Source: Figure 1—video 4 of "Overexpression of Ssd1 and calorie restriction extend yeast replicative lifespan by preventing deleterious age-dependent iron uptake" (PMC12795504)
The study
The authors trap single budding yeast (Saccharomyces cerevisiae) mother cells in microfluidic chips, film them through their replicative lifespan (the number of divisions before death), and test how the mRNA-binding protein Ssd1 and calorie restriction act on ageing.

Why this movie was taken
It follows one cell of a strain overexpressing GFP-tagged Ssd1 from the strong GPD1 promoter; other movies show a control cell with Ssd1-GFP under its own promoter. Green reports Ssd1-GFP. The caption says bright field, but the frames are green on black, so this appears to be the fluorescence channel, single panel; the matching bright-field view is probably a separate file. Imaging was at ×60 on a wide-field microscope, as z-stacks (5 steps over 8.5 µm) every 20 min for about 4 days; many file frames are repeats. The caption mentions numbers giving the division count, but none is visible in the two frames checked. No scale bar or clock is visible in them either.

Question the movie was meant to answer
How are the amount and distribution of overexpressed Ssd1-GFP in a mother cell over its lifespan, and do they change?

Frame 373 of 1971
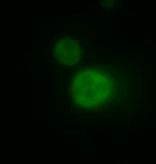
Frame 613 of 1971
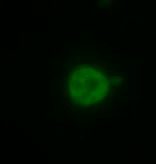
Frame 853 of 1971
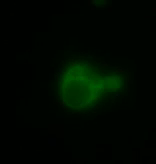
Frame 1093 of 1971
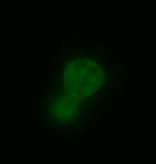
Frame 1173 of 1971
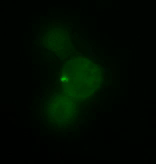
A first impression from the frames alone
Ssd1 foci may follow the cell cycle: present with a well-grown bud or around separation, absent while a new bud emerges. In the sampled frames, foci coincide with a medium or large bud or daughter (659, 769, 878, 1173, and the last daughter in the images before 1853). The mother is smooth when a slender or early bud is emerging (275, 549, 613, 853, 933, 1317). Between 853 and 878 the body on the same flank goes from joined and small to rounder and separate, and an intense focus appears. Frames 1043, 1185 and 1207 have foci but no visible partner, which could be the window just after daughter loss. From other work, Cbk1 kinase phosphorylates Ssd1 and activates Ace2 in the late-mitotic daughter, and mitotic kinases can dissolve RNP condensates, so periodic assembly and clearance is plausible. The notes treated the trigger as unknown. The cycle link is inferred from one cell without neck or nuclear markers.

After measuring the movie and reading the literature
Ssd1 clusters appear when the bud is large
In one ageing yeast cell making too much of the RNA-binding protein Ssd1, bright Ssd1 clusters first appeared beside a well-grown bud in 11 of 12 episodes and never on an emerging bud, as the authors already report for many cells.

Tests that the claim needs but that cannot be run here come first: there is no bud-neck or nuclear marker, no kinase perturbation, no faster imaging and no second overexpressing cell with usable bud staging. What follows is one cell, staged by bud size.

The first reader proposed that bright Ssd1-GFP foci in this ageing mother follow her division cycle. The observation holds, and it is a headline result of the source paper.

The file is about 197 images, 20 minutes apart, and 20 show discrete foci before death, the earliest at frame 317. I staged the bud over frames 289-1237. Foci were present in 0 of 23 images with an emerging bud, 13 of 50 with a medium or large bud and 5 of 22 with no partner. Of 12 focus onsets, 11 were beside a medium or large bud against 6.3 expected (p=0.02; p=0.03 with doubtful buds reclassed). A flank-signal measure that ignores my staging agrees (p=0.03).

Several measurements weaken it. Counting all focus images, the large-bud excess is borderline (p=0.05) and goes with strict labels (p=0.21). The absence of onsets on emerging buds is p=0.04-0.05, and 0.13-0.14 with doubtful buds reclassed. Foci are not depleted when no bud is visible (5 against 4.2), and 6 of 17 cycles had none. From about 1217 to 1809 several large daughters grew without a detected focus. A large bud is therefore a usual setting for onset, not a sufficient trigger.

The other movies cannot repeat the test: two are bright field, one lacks bud context, and the control cell shows no comparable focus.

The paper reports the pattern with the same proxy: typically G2/M, very rarely G1/S, virtually always dissolved by cytokinesis, plotted for many cells in Figure 2A. Total Ssd1 is plotted separately and carries no stage information. Sit4 assembly and Cbk1 clearance are offered as speculation in its Discussion and Figure 6. That mechanism is untested here and there.

One detail departs slightly from the paper's summary. Between 957 and 969 the daughter disappears, yet foci remain at 969 and 977, and she buds again at 997. Two other cycles look similar but their images are defocused or interrupted. I cannot separate persistence from re-formation, and Figure 2A marks some mid-life G1 foci, so this is a minor exception.

Verdict: real, in the source paper, low interest.

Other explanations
1) Focal-plane sampling: foci could be missed or caught as the plane changes; 1037 and 1189 are defocused or dim with a focus. Against: emerging-bud images are sharp and smooth. About 0.07 as main cause; it may explain some missed cycles. 2) Chance: main tests give only p 0.02-0.03 and weaken to 0.13-0.21 in some variants; Fig 2A makes chance unlikely, about 0.03. 3) Age alone: no focus detected before 317, so age gates foci, but this does not explain 0/23 on emerging buds; likely acts together with the cycle. 4) P-bodies or stress granules: the paper finds no colocalisation during ageing; not testable here. 5) Hot pixels or neighbour bleed: foci lie in the mother, move and last 1-3 time points; rejected.

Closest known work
Nearest: PMC12795504 (opened, source): same finding, strain and bud-size proxy, in many cells. Left as new: nothing on the cycle link; at most one sharp mid-life example of foci after daughter loss. PMC12424809 (opened, its preprint): same statements. PMC6097839 (opened): Ssd1 and P-bodies rise with age; no cycle timing of Ssd1 foci in the passages returned. PMC3897418 (opened): Cbk1 negatively regulates Ssd1; no condensate timing in the passages returned. PMC5011436 (not opened): fission yeast Orb6 inhibits Sts5 granules, an analogous logic. Kurischko 2011 and Kurischko & Broach 2017 known only through the source's citations.

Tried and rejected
Bright-field video 3 as a staging partner: rejected, its daughters leave on different flanks and times and it reaches 29 divisions. Videos 1 and 2 pair with each other. 'All focus images favour large buds': not significant under strict labels (p=0.21), so only onsets are claimed. 'Foci are absent with no bud': rejected, 5 of 22. Highest control ratios come from frames 1-21, before a cell fills the trap, and 1111-1131, near the dead cell.

